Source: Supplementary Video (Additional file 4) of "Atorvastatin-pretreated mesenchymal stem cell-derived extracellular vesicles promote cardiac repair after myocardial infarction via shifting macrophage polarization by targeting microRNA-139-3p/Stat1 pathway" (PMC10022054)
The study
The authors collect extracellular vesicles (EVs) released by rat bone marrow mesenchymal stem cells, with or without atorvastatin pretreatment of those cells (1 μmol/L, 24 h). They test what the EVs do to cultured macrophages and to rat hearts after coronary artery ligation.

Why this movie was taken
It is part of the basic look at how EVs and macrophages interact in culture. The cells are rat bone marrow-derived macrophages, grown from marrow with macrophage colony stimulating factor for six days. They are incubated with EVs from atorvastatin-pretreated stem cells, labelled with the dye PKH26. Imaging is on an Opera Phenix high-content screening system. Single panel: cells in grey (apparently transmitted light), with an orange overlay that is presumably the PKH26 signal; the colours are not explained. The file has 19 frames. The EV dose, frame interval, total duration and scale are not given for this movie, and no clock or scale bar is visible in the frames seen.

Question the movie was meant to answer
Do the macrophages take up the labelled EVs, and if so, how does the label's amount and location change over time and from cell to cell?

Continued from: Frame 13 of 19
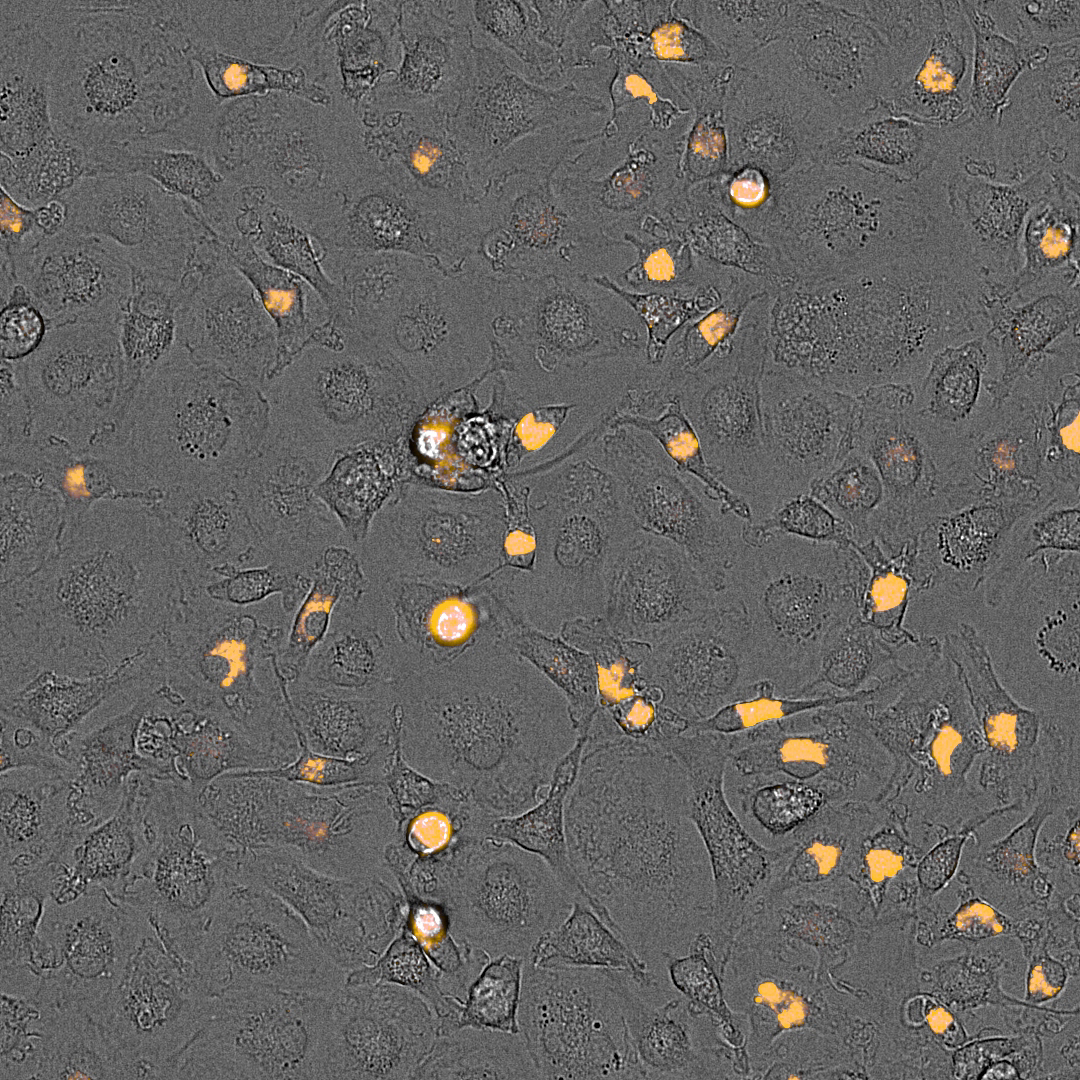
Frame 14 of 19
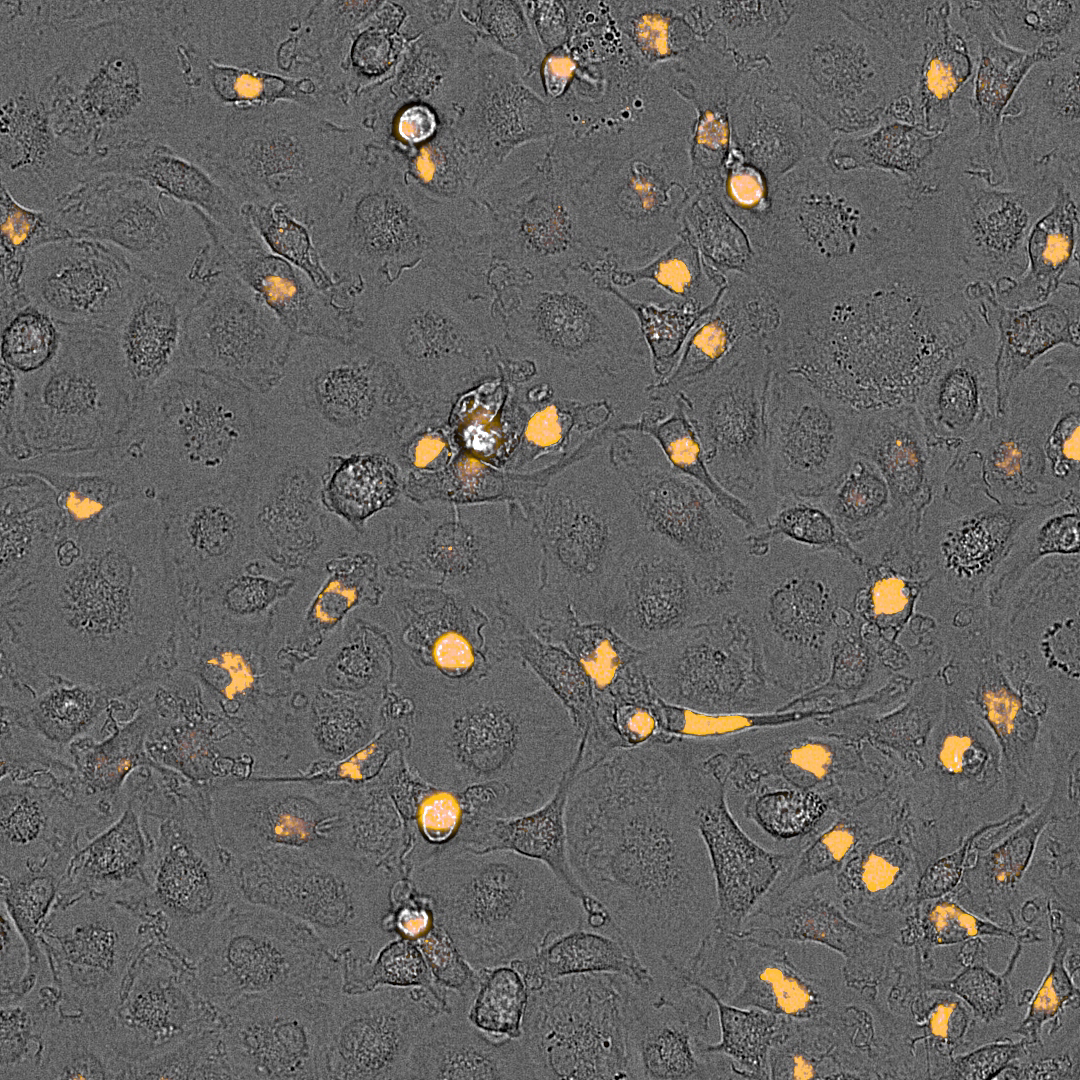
Migration dominates this interval, and moving macrophages drag and reshape their PKH26 store. In the lower group, a spindle cell advances until its front meets a small labelled round cell, leaving a long, thin tail behind. Its blocky patch stretches into a wedge that tapers toward the tail, while the front stays clear. The store probably trails the nucleus, deformed by the narrowing body; its larger area alone need not mean more uptake. A smaller spindle cell at lower left likewise moves away from a fine tail with its label.

Lightly loaded cells continue to gather dye: a broad cell at lower left turns a haze into a brighter central patch, and one near the top condenses faint grains. Inward transport, fresh uptake or both could explain this.

The central cluster regroups: the tethered cell below it disappears from its place, probably drawn back in, while a refractile, partly labelled body remains among its neighbours. Individual identities, and any transfer, cannot be followed there. The giant cell draws its granules together but remains nearly unlabelled.

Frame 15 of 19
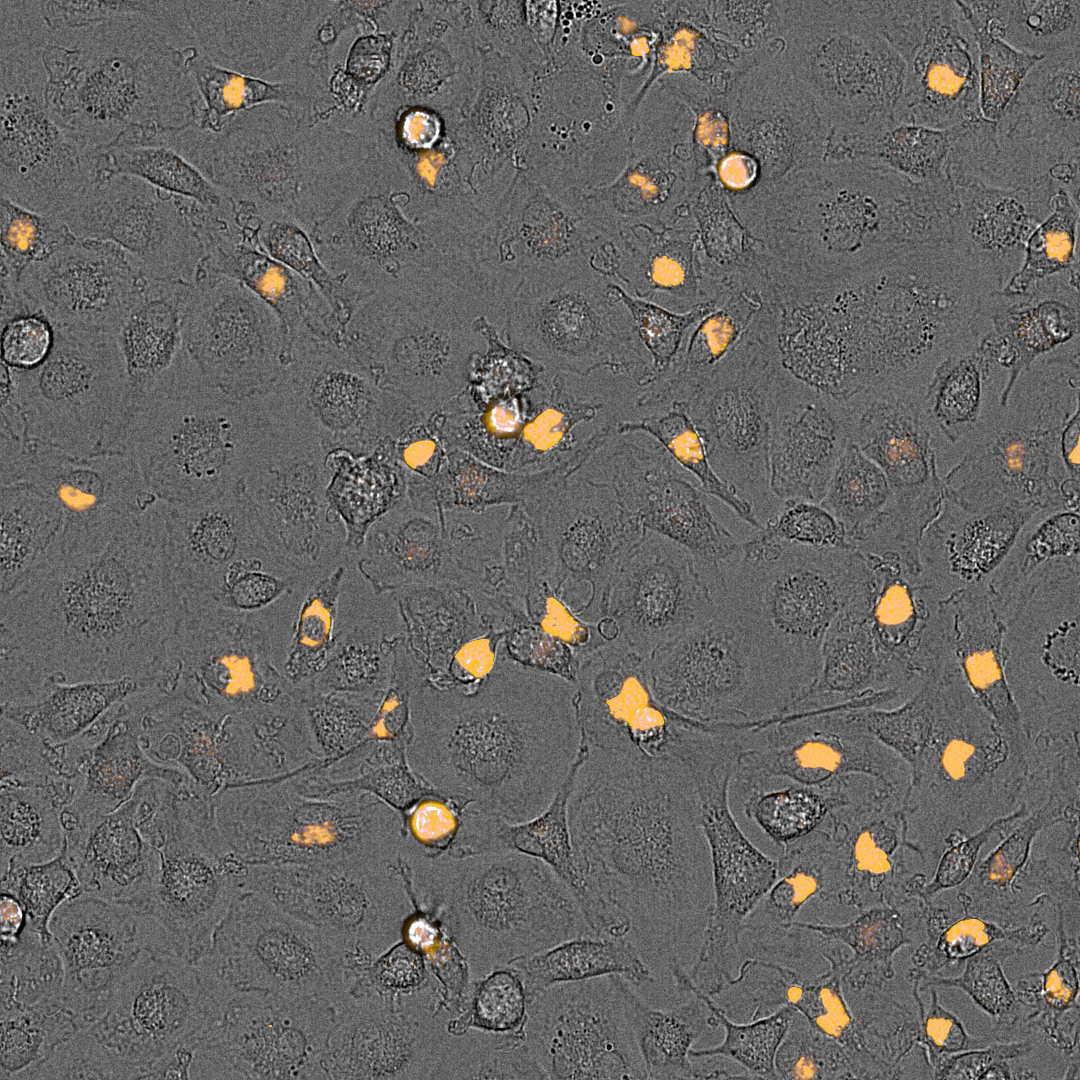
The migrating spindle macrophage in the lower group now pulls its body forward past the small labelled round cell, which ends up against its rear flank, so that their labels touch. The spindle's stretched PKH26 wedge shortens into a lobed block as the body widens, while a long tail still marks its path. A clear, rounded area, probably the nucleus, sits ahead of the block, which supports the idea that the store trails the nucleus. The joined labels cover about as much area as the two did separately, so this shows deformation of the store but does not settle whether its earlier growth came from stretching or uptake.

Packing and migration can go together: a cell at the right of that group elongates as its loose grains close into a solid block. A neighbour below gathers grains into an arc beside a clear area, and two others hold compact patches to one side of theirs, consistent with juxtanuclear endosomes and lysosomes clustering, without requiring new uptake.

Left of this group, a labelled sphere flattens and becomes angular, keeping its dye. The central cluster opens into a grainy, mostly unlabelled cell and a labelled sphere, so the diffuse dye there was probably partly defocus. The giant cell remains nearly blank.

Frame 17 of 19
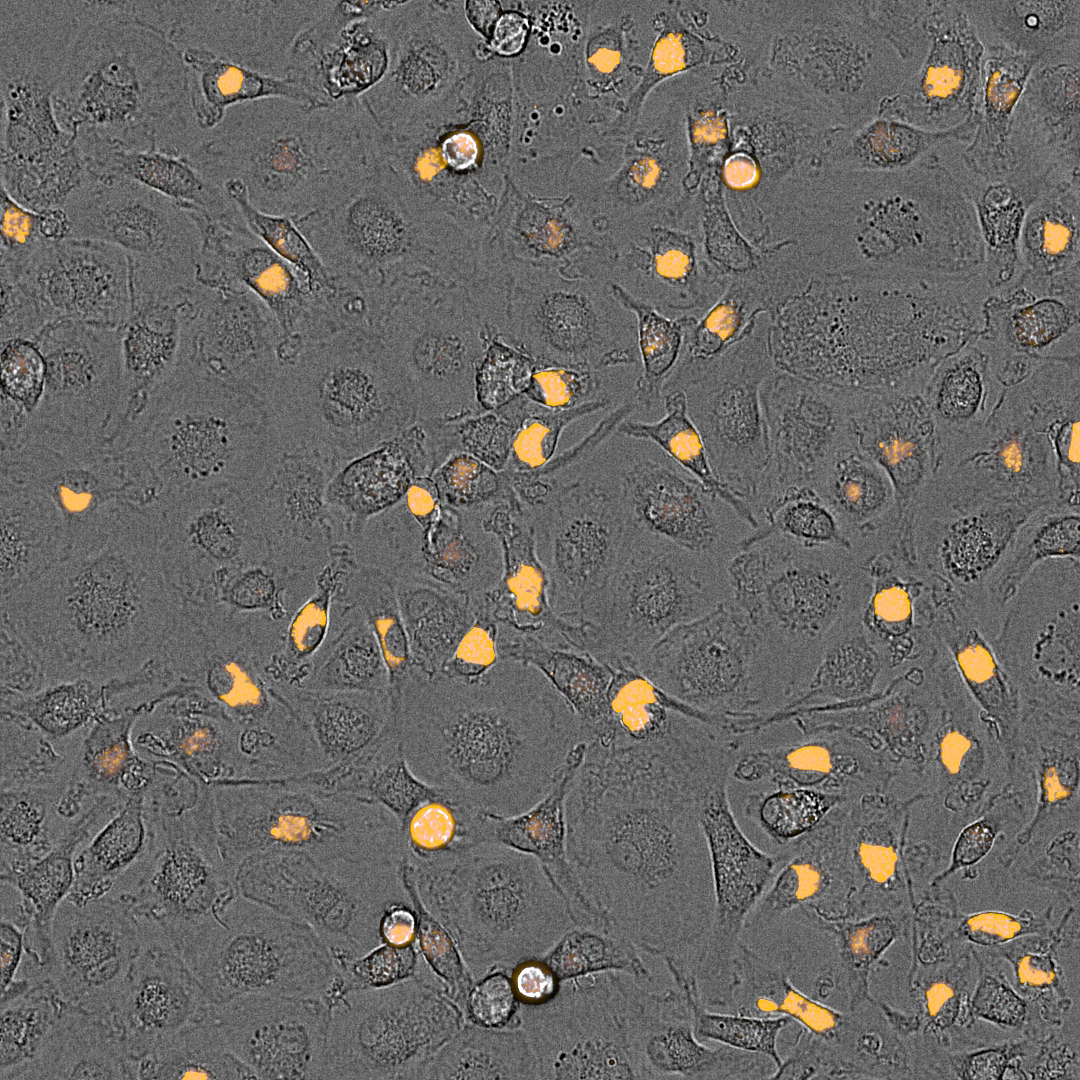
Newly recruited macrophages continue to gather dye, with label across the field up by about a sixth over these two frames, while a cell suspected of dying appears to have settled again. In the central cluster, the refractile labelled sphere is replaced by a second attached cell, leaving two neighbours with separate patches. It most likely re-spread, which argues against lifting off or death, although its identity cannot be followed with certainty.

A spindle cell at top right and several faint cells around the centre show clearer grains near their middles, consistent with slow uptake or inward transport; two cells at lower left brighten several-fold. Near the top, another cell gathers scattered patches into one compact store.

Left of the lower central pair, a migrating spindle cell's two patches join around a clear oval, probably its nucleus, so one perinuclear store can look like two. Beside that pair, a grainy cell separates from its bright neighbour and keeps its grains, so they were not just overlap; it then touches another loaded cell.

In the lower group, the small round cell's label stays joined to the migrating cell's in a more compact mass, through overlap, adhesion or engulfment. The giant cell stays nearly blank.

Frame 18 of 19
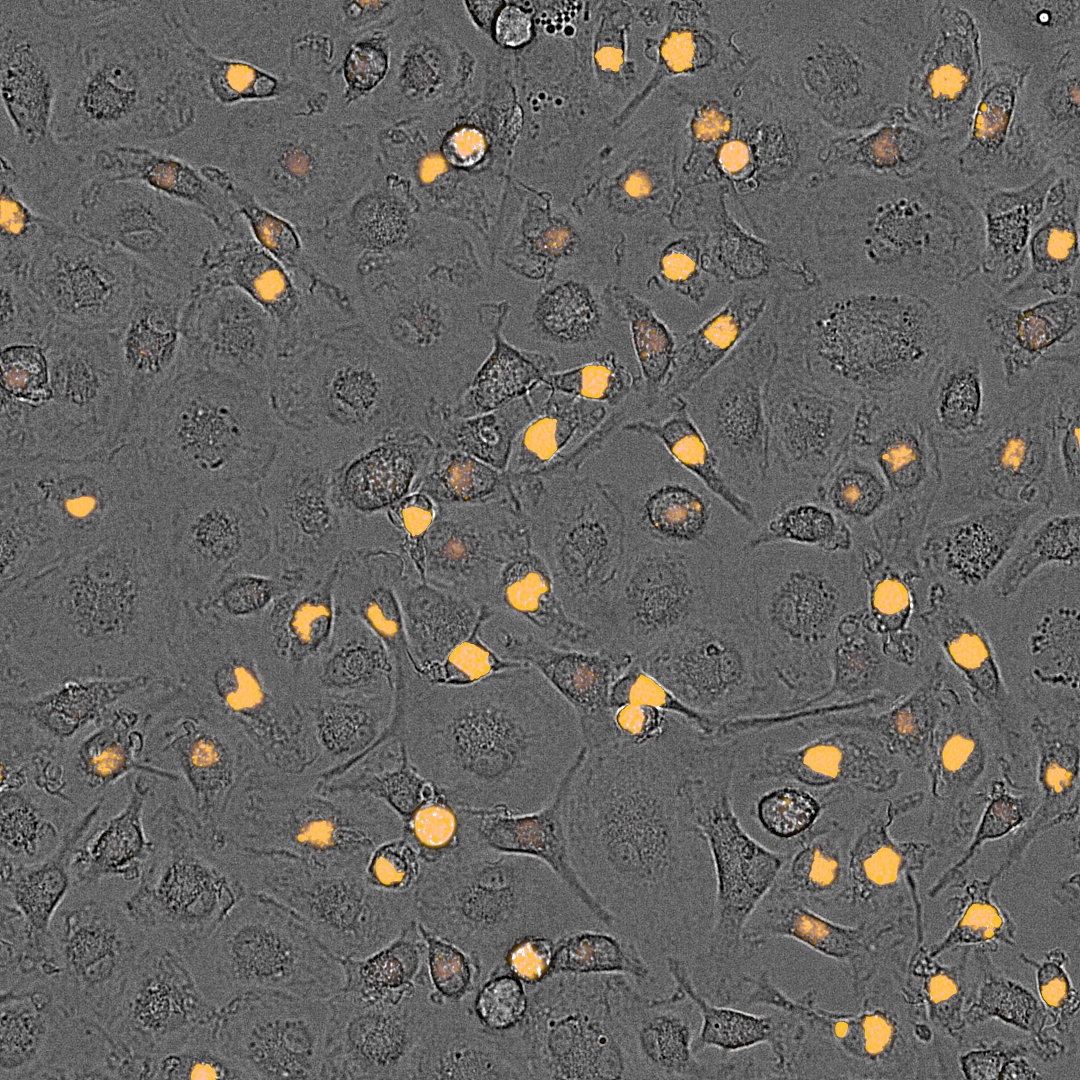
The loaded macrophages keep migrating and compacting their PKH26 stores, while late-loading cells still gain label. Left of the lower central pair, a spindle cell draws the label from around its probable nucleus into one bar on its flank, leaving a long tail behind. Nearby, a lumpy patch tightens into a two-lobed mass beside a clear area. Endosome and lysosome clustering could explain both without new uptake.

Right of centre, a grainy cell gathers streaks into a denser patch and its signal rises by about half; two faint cells at lower left nearly double theirs. Total displayed label also increases, so uptake probably continues, though gathering faint grains above the display floor may add to it. A faintly grained, spread cell right of the central cluster rounds up and its grains sharpen, so thickness probably contributes to its gain.

The small round cell and its migrating neighbour now show two stores joined at a narrow contact. This weakens the engulfment reading and favours overlap or adhesion. Near the top, a refractile labelled sphere softens beside ruffled membrane, probably settling or re-spreading. The giant cell pulls its granules together, still nearly blank.

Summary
Cultured macrophages appear to capture EVs and carry the dye-bearing membrane inward, packing it into one or a few stores beside the probable nucleus. Endosomes and lysosomes are the likely compartments, though none are marked. Only frame numbers give timing, and frame 19 repeats frame 18.

In frame 1 a minority of cells hold small PKH26 grains or clumps, covering about 0.4% of the field. Coverage then climbs to 1.2% in frame 4, 2.9% in frame 10, 3.7% in frame 14 and 4.5% in frame 18, while large patches rise from 5 to about 50. Loading therefore continues to the end, by growth in marked cells and recruitment of new ones. Around the crowded lower group it nearly levels off from frame 14, partly because the display saturates; elsewhere it keeps rising. Meanwhile cells round up, re-spread and migrate with their stores, which stretch, pinch, rejoin or curve around a clear, probably nuclear, area. One late-loading broad cell at lower left gains about fivefold between frames 13 and 18.

No release is evident. Some rounded cells suspected of dying probably re-spread, and the engulfment suggested in the lower group was not supported. The giant cell shows no label above the display floor, and most broad cells stay nearly blank through frame 18.

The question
Largely yes for the label, less surely for whole EVs. Frames 1, 4, 10 and 18 show label increasing in already marked cells and appearing in blank ones. Frames 12, 15 and 18 show scattered grains becoming compact juxtanuclear stores that travel with the cells, which supports internalization. Loading differs strongly: many compact, spindle-shaped or polygonal cells load heavily, while most broad cells load little, and a few broad cells load late but well.

The movie cannot prove that whole EVs entered, because free PKH26, dye aggregates or dye transfer could look alike and no dye-only control or optical sections are shown. In other work most PKH26 signal did not coincide with tagged EVs [PMC8741769], and proteins and lipoproteins carried a related dye into cells [PMC5699187]. Saturation, a display floor, focus and cell thickness limit intensity comparisons, and no untreated-EV group tests atorvastatin's effect.

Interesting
First, many broad cells and the giant cell stay nearly blank beside loaded neighbours, yet some broad cells load after a delay. Uptake rate may depend on macrophage state or maturation. I am fairly sure of the pattern, less of the cause. Test with unsaturated, volume-corrected imaging, phenotype markers and a second cargo such as dextran.

Second, the store behaves as one deformable unit: it pinches into two lobes and closes again in frames 12 and 13, and trails the probable nucleus in a migrating cell in frames 14 and 15. Microtubule motors may gather the compartments while migration deforms them. I am confident of the movement, not the mechanism. Test with LAMP1, nuclear and microtubule labels, plus dynein inhibition.

Third, some cells gain grains after joining labelled neighbours: one blank spindle cell does so between frames 8 and 9, though its gain stays small. Loaded cells also often cluster. Cells might pass on dye or share locally high EV access. Confidence in transfer is low. Test by washing loaded cells, mixing them with separately marked unloaded cells, and comparing contact with shared medium alone.

